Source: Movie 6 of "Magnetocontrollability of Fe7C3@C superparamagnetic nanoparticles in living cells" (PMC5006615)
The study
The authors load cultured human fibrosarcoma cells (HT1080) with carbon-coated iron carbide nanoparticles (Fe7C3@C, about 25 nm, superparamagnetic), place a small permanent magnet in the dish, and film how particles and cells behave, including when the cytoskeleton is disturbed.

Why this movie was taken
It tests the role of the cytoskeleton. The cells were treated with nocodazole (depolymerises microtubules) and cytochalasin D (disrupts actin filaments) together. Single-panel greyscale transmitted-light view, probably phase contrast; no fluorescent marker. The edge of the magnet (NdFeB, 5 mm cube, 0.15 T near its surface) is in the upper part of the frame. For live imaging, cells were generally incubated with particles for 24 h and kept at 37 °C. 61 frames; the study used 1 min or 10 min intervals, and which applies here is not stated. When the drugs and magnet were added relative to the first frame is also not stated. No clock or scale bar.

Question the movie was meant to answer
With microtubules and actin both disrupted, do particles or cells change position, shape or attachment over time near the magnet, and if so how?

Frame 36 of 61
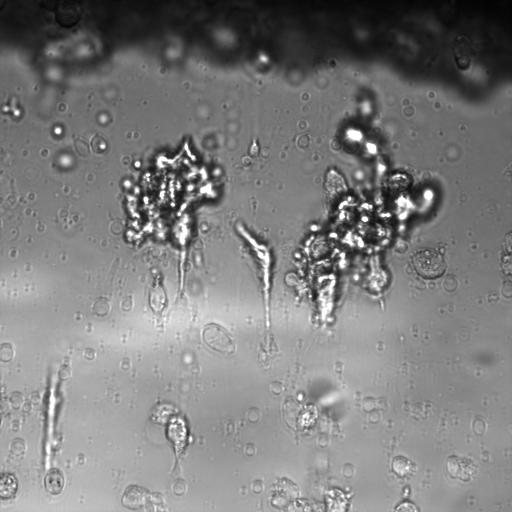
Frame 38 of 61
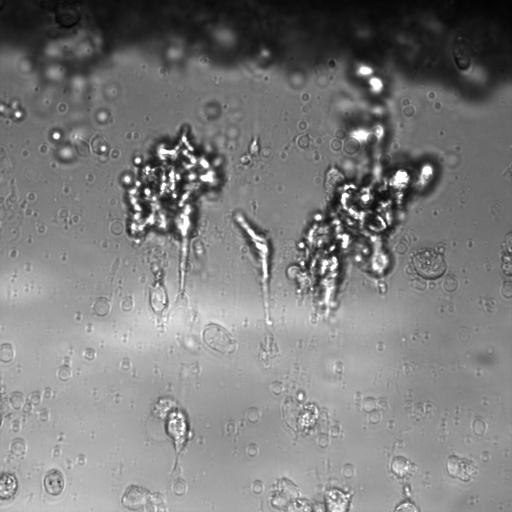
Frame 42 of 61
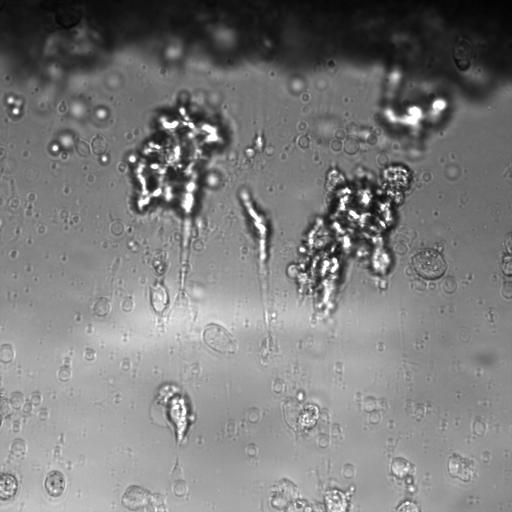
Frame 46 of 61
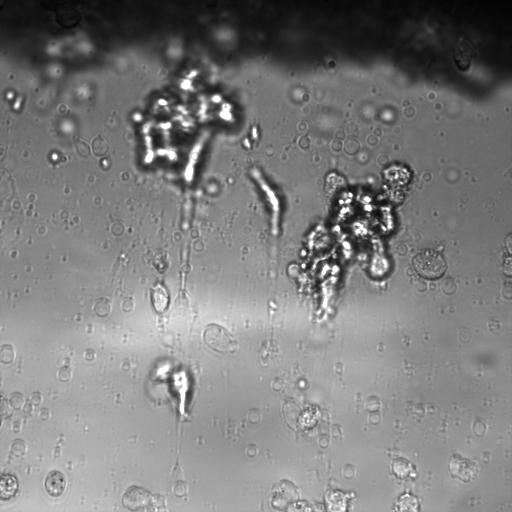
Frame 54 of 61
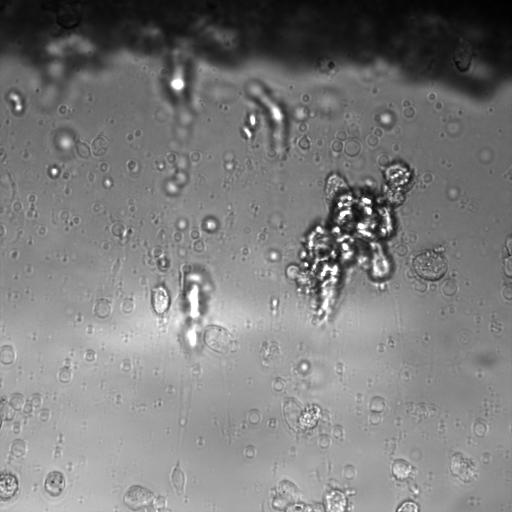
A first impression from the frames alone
Four separate objects speed up in the same window, at different distances from the magnet. Seen: after many frames of very slow creep, the left clump quickens from about frame 37-38, the spindle from about 38-40, the distant pair and the small remnant from about 41-43. Rear tethers of the clump, spindle and pair then fail within a few frames of each other (about 48-54). The notes explain each as progressive local adhesion failure, but independent adhesions need not fail together. Inference: a shared trigger is possible, such as a drug or viability threshold, a slow flow set up as the large column left (36-38), a changed magnet position, or a change in frame interval. The right clump and flat cells did not join in, so any trigger acts only on objects already near yielding.

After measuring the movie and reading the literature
Late wave of detachments, no shared start shown
In one film, several cells or cell groups held near a magnet slide faster and break loose within the same stretch, but the three that could be tracked well had begun speeding up earlier and at different times, so a sudden shared trigger is not shown, though a small common push cannot be excluded.

What cannot be tested comes first: the film has no timestamps, no tracer beads and no repeat, so the cause of any shared timing is open. Synchrony was tested on three objects in one movie.

Cells loaded with magnetic particles, with actin and microtubules both disrupted, are pulled toward a magnet. All four objects named by the first reader are faster in frames 37-52. Three track well: the left clump goes from under 1 to 15 pixels per frame, the pair from below 0.5 to 15, and the spindle from 2-3 to over 12; the spindle was never slow. The remnant tracks poorly. Three of three rear tethers fail by eye within about frames 45-50.

A shared start near frame 37 is not supported. None of the three begins there: first rises fall near frames 21, 24 and 30. Separate starts beat a common one by 5.1 BIC units, and frame 37 is worse by 119. A simulated shared start at frame 37 was recovered in 12 of 12 runs, so the test works.

Several results cut the other way. Thick cell material is lost in two waves, frames 1-11 and 36-51, with a near-plateau between, so departures are clustered; I count six in the second wave. All three objects step up together at frames 37 and 41, the latter as an L-shaped piece leaves. Shuffling gives p = 0.105 for frame 41, and step correlations in the window are 0.31-0.45. A common later bend fits almost as well at several frames, though separate bends still win by 4.6. A modest common push is therefore unproven, not excluded.

Artefacts are unlikely but not closed. The undisturbed magnet edge stays within a pixel through frame 53; floor creep does not rise, on only two patches; loose specks keep pace to about frame 37.

The best account is ordinary: footholds shrink under a steady pull, creep accelerates, and a shared slow drug history brings failures into the same period. The tracks and tethers are seen; this mechanism is inferred. The source paper already says cells lost contact and that speed depended on degree of detachment, with an EDTA analogue (Fig. 7); it does not discuss timing in the passages read. Related published work covers cytochalasin-driven detachment, force-dependent bond breakage and sequential bond failure. Two drug-free movies showed no detachment in sampled frames. What is left as new is a time course for three objects, of low interest.

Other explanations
1. A modest shared push or local coupling in f35-42 (about 15%). For: second wave; 3 of 3 step up at f37 and f41, the latter as the L-piece leaves; a loose body crosses the frame at f34-36; the pair lies in the clump's column. Against: shuffle p 0.105; separate bends preferred by 4.6 BIC; all 3 already accelerating; flat cells show no kick. The remnant does not join at f41; the clump gap to it was ~54-75 px, from an incomplete mask.

2. A sharp drug or viability threshold (about 6%). For: the second wave. Against: staggered onsets and a still right mass. A slow shared drug effect is part of the best explanation and cannot be separated.

3. Longer frame interval (about 5%). Against: floor creep ~0.13 px/frame at f30-41 and ~0.08 at f42-61, but from only two patches; specks ~6 px/frame at f19-30 and 4-9 at f29-37. For: the joint steps at f37 and f41. No timestamps, no clean specks later.

4. Magnet shift (about 3%). Against: edge at x300-340 within 65.8-66.5 px, f19-53; other edge segments wander by several px where cells arrive, and field strength is unmeasured.

5. Tracking or focus artefact (about 1%): visible by eye and kymograph, though late values are rough as objects lift.

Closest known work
Nearest opened: PMC5006615 (source): same movie, speed tied to degree of detachment. Left as new: only the time course of 3 objects and the two-wave loss of material in one film.

PMC9029771 (opened, passages): cytochalasin D causes rounding, loss of adhesion and often detachment; nocodazole does not. Drugs singly, cardiac fibroblasts, no magnet.

PMC4157833 (opened, passages): trypsin de-adhesion with sigmoidal kinetics and force-dependent bond breakage; contractility, not a magnet, pulls.

PMC4256016 (opened, passages): unevenly loaded bonds fail in sequence; E. coli fimbriae in flow.

PMC9033785, PMC3443103, PMC5491521: search openings only, not read.

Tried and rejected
- Shared onset at f37: worse by 119; simulated one recovered 12 of 12.
- My first claim that losses run throughout the film: wrong. They come in two waves; the right side pair I had listed separately is part of the L-piece.
- My first claim that jump models are clearly worse: true for the pair only; the clump's is within 1.9 BIC of exponential, and the pair's best single curve is a power law, not exponential.
- Irregular frame clock: not shown, but detrended residuals only detect fast fluctuation.
- Free-speck clock: usable to about f37; blob linking mostly caught clump texture.
- Floor patches: two only, no magnet patches.
- First pair template failed at f47-48 and the second is rough after f47.

